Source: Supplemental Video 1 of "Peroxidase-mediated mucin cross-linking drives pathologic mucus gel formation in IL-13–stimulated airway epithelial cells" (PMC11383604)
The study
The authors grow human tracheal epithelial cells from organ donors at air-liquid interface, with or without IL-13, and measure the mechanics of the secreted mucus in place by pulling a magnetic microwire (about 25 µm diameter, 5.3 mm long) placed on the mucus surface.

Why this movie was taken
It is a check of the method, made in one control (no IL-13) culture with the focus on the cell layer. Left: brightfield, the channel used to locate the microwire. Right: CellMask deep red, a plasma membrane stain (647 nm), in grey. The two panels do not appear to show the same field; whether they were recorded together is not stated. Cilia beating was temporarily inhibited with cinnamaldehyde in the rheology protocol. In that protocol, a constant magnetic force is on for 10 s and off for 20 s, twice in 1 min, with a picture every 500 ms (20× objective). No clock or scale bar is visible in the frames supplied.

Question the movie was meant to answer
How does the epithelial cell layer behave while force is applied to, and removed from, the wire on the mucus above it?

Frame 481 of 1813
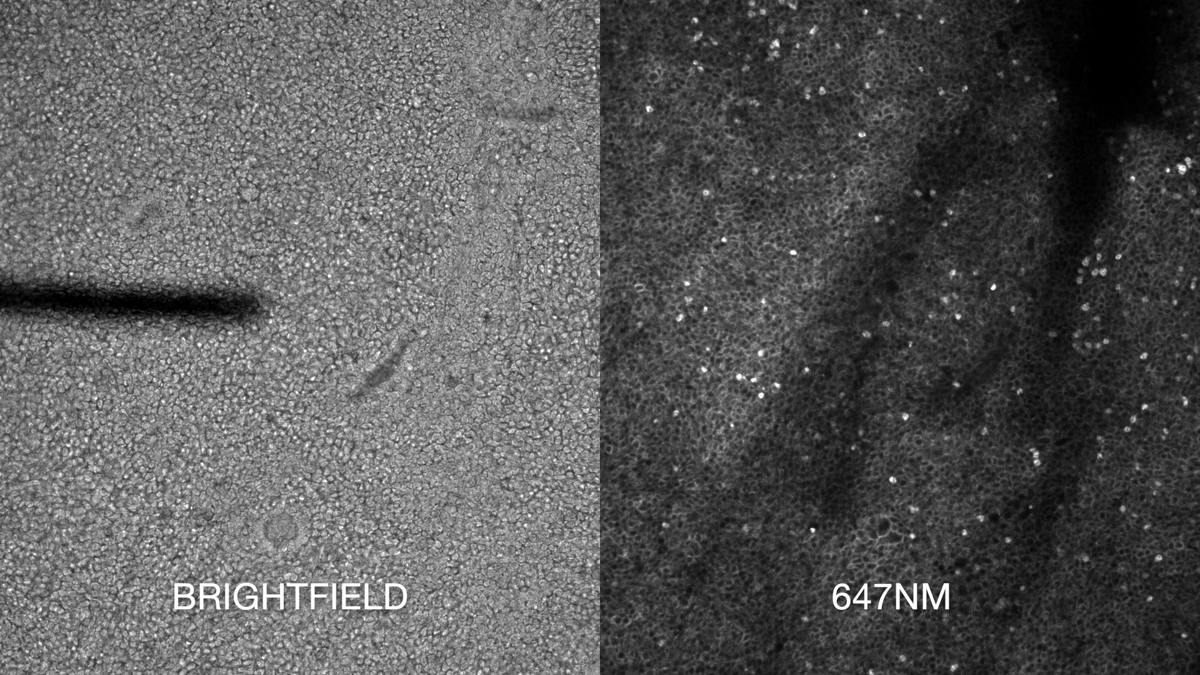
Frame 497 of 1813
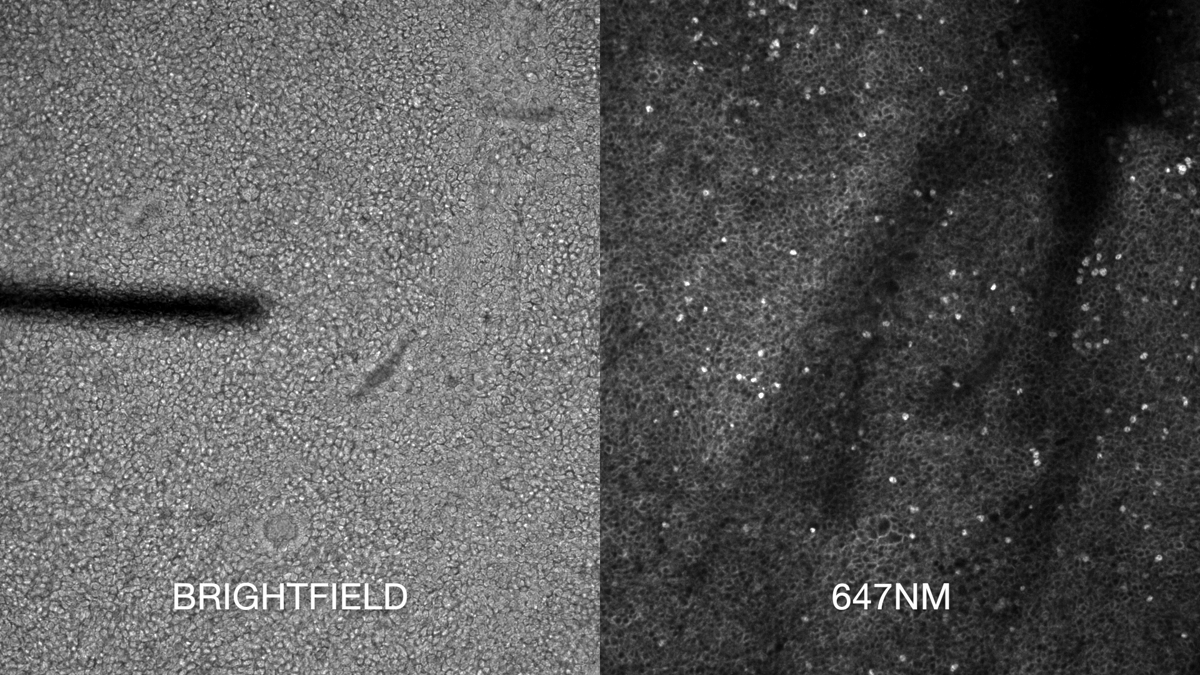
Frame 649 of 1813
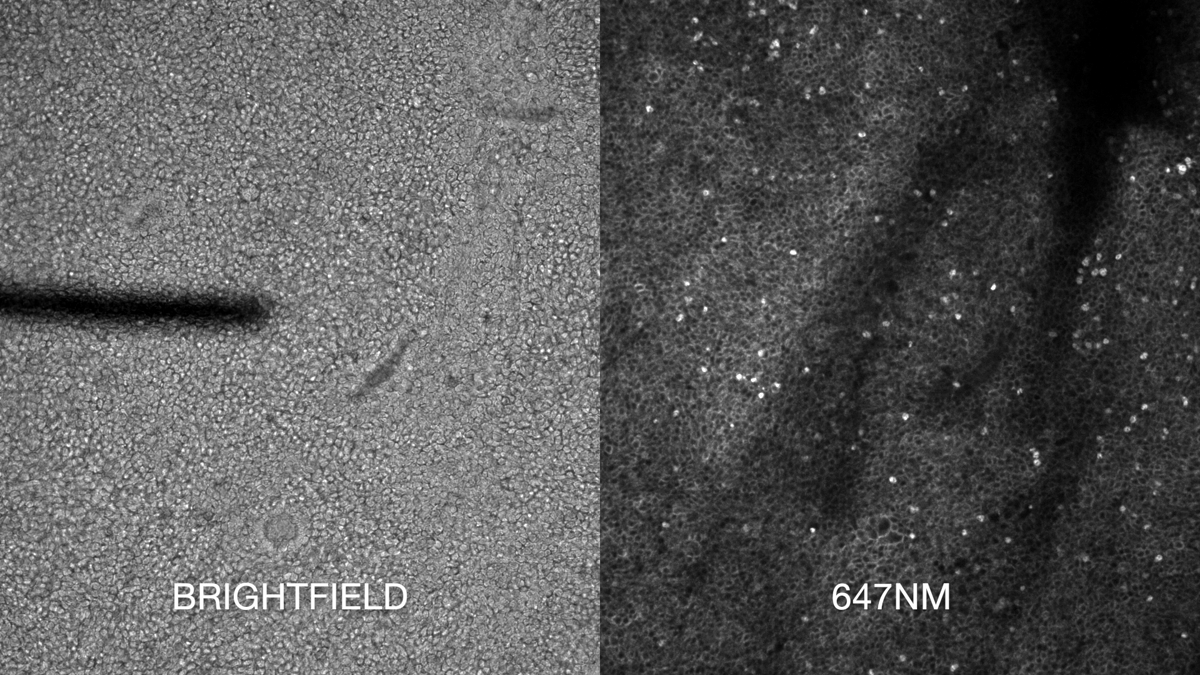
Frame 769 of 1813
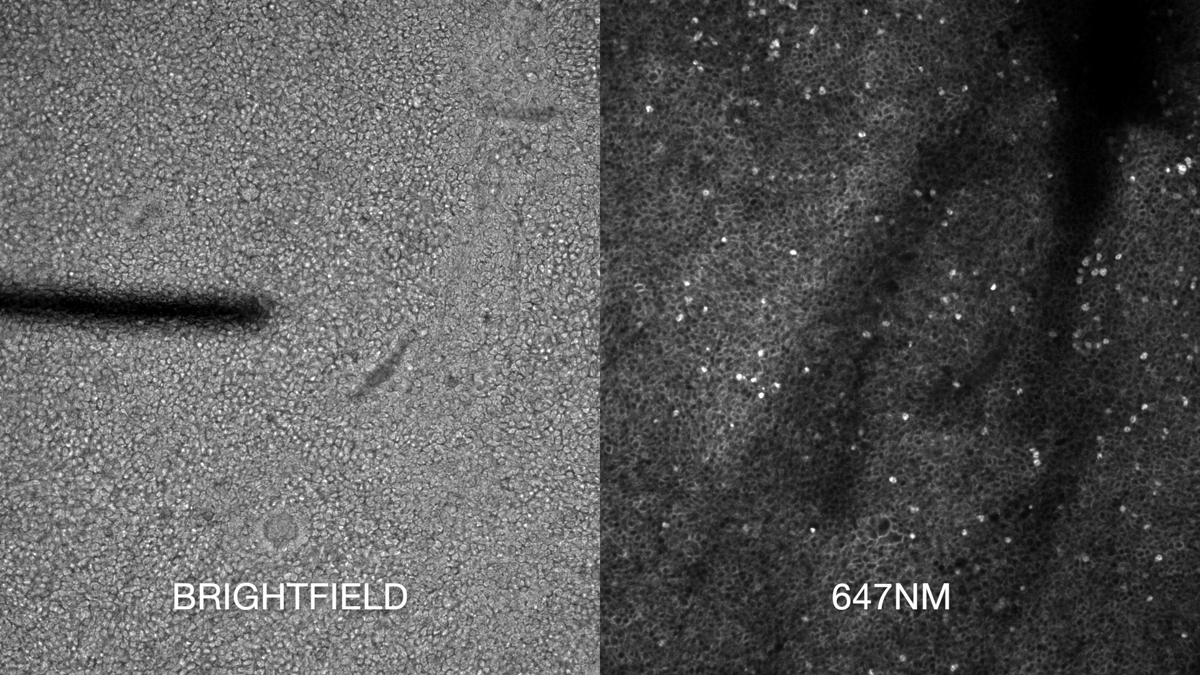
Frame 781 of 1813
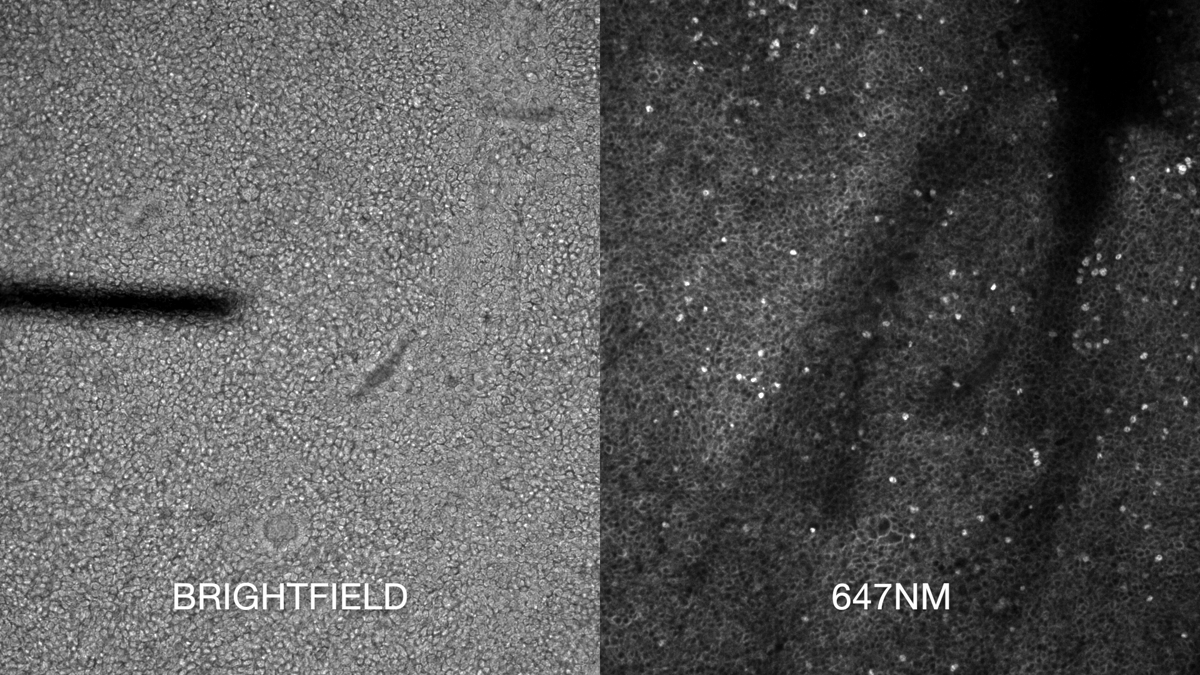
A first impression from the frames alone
Mucus far from the wire appears to strain with each pull, in discrete spots over still cells. Seen: faint brightfield shading over cells that do not move changes at each loading, keeps changing during creep and fades during recovery. It is absent before loading and absent from CellMask. Inference: the gel or its surface carries strain many wire widths away and refracts the transmitted light. The spotty pattern could mark thicker mucus, strands, anchoring points or passively bent cilia. A wire sliding on a thin local film should not do this. If it holds, shading could give a label-free map of how far the mucus carries shear, which sets the volume that the wire actually tests.

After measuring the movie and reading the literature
Pulling one wire moves mucus far away
When a magnetic wire lying on airway mucus is pulled, faint material above the motionless cells shifts in patches up to about 200-250 micrometres away, in the same pattern on both pulls.

What cannot be settled comes first: no movie has tracers at known heights, a mucus-free control or labelled cilia. Gel, surface film and added liquid therefore cannot be separated, and strain was not measured.

The epithelium stays still, as the authors say: cells shift by no more than 0.06 pixel away from the wire. The two panels are the same field, registering at exactly zero offset.

Above those cells something moves. In 55 of 81 brightfield blocks at least 100 pixels from the wire, loading changes the image by more than twice its no-force change and in the same pattern on both pulls. This includes 20 of 29 blocks at 220-300 pixels, roughly 200-250 µm. Without force 0 of 81 repeat, and in the membrane stain 0 of 81 pass. Release inverts the pattern. Stage, lamp and compression do not do this; the wire's halo explains only the nearest band.

Is it motion or optics? Strong spots come as paired lobes, as displaced objects give. One dark patch of seven features fitted has a clear path, backward along the wire's axis and back; a second leans weakly forward and five are undecided. In the second control movie two debris clumps off the wire's axis are dragged and partly recoil, though its wider background does not repeat between pulls. I put displacement of apical material at about 0.8 and surface lensing at about 0.15.

The first reader's strain reading goes too far: features show displacement only where texture exists, so spots need not be anchors or thick places.

Do patches follow the wire? Mostly. During the pull their change grows by a median factor of 1.05, equal to the tip's 1.055. But patches differ repeatably (r=0.88 between pulls, 55 blocks): 17 grow beyond 1.1, 10 fall below 0.9 and 4 below 0.8. My first measure had overstated the fading. In the IL-13 movie 23 of 89 blocks pass, mostly within 220 pixels, and none fade; force, focus and travel differ, so it is not a fair control.

The paper plots only wire-derived compliance and viscosity in Figures 2, 3 and 5 and Supplemental Figure 1 and uses a layer above a no-slip plane. The nearest outside paper, PMC11078553, uses the same wire on intestinal mucus and shows no displacement field in the passages read. Far motion around a dragged probe is expected mechanics; what is left is a label-free instance in one airway culture, with uneven, repeatable responses. Beads at several heights, tracked during a pull, would decide which layer moves.

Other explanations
1. Wire shadow or defocus halo. For: dominates within about 50 px. Against: paired compact lobes 200-300 px away and some patches that fade while the tip advances. About 4% for far patches.
2. Stage shift, focus jump, lamp. Against: shift about 0.04 px and regressed out, steady level. About 2%.
3. Compression. Against: 0 of 81 blocks repeat without force. About 1%.
4. Tilt or lensing of the air-liquid surface with little material transport. For: the wire is at the surface, some shading is broad, 5 of 7 features have no decidable track, and a change of size equal to the tip's (median 1.05) is what this also predicts. Against: one clear track through intermediate positions and carried debris in movie 2. About 15%.
5. Motion of a surface film or of the 30 µL PBS added apically rather than gel: a sub-case of displacement, about 30%. Partial recoil argues against pure liquid.
6. Bent cilia: not testable.

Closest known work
PMC11078553 (passages opened) is nearest outside the source: the same microwire method on intestinal mucus, assuming the wire tests bulk material because its diameter is close to the layer thickness (~30 µm); no displacement field in the passages read.
PMC11383604 (source, passages opened): wire motion and still cells, not the far field.
PMC9060506 (passages opened): abrupt recoil of microdisks attributed to elastic mucus strands in CF pigs; same idea of remote elastic coupling, at centimetre scale, in vivo, without a known force.
PMC4975472 (abstract only): model of mucus flow and surface shape in cultures.
Left as new: a label-free record, in one control airway culture, that a known pull shifts apical material about 200-250 µm away. That a dragged probe moves its surroundings is established mechanics. Ten searches of open titles and abstracts found no such map; the search is not exhaustive.

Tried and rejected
Measurements against my reading: (a) my first late/early ratio projected the late pattern on the early one and overstated fading; by change size the median equals the tip and 4 of 55 blocks fade below 0.8 in both pulls, while 2 of the 15 blocks low by projection keep at least 0.9 of their size in both pulls. (b) 26 of 81 blocks fail the loading test. (c) Movie 2 far step maps do not repeat; its moving background or focus may hide it. (d) Movie 2 tracking: big-clump template score falls to about 0.35 as the clump deforms; the small clump is lost in some frames (raw track jumps at picture 51, subtracted track lost in pull 2), and a strand track is unreliable. (e) Movie 3 shows no fading and little far response. (f) Fourier fit: forward and reverse displacement nearly tied, no displacement map possible. (g) 5 of 7 features have no decidable direction. (h) Slow monotone changes in two quiet areas look like drift. (i) A faint band in CellMask is not force-locked. Control against IL-13 range: not compared, since focus, force and travel differ.

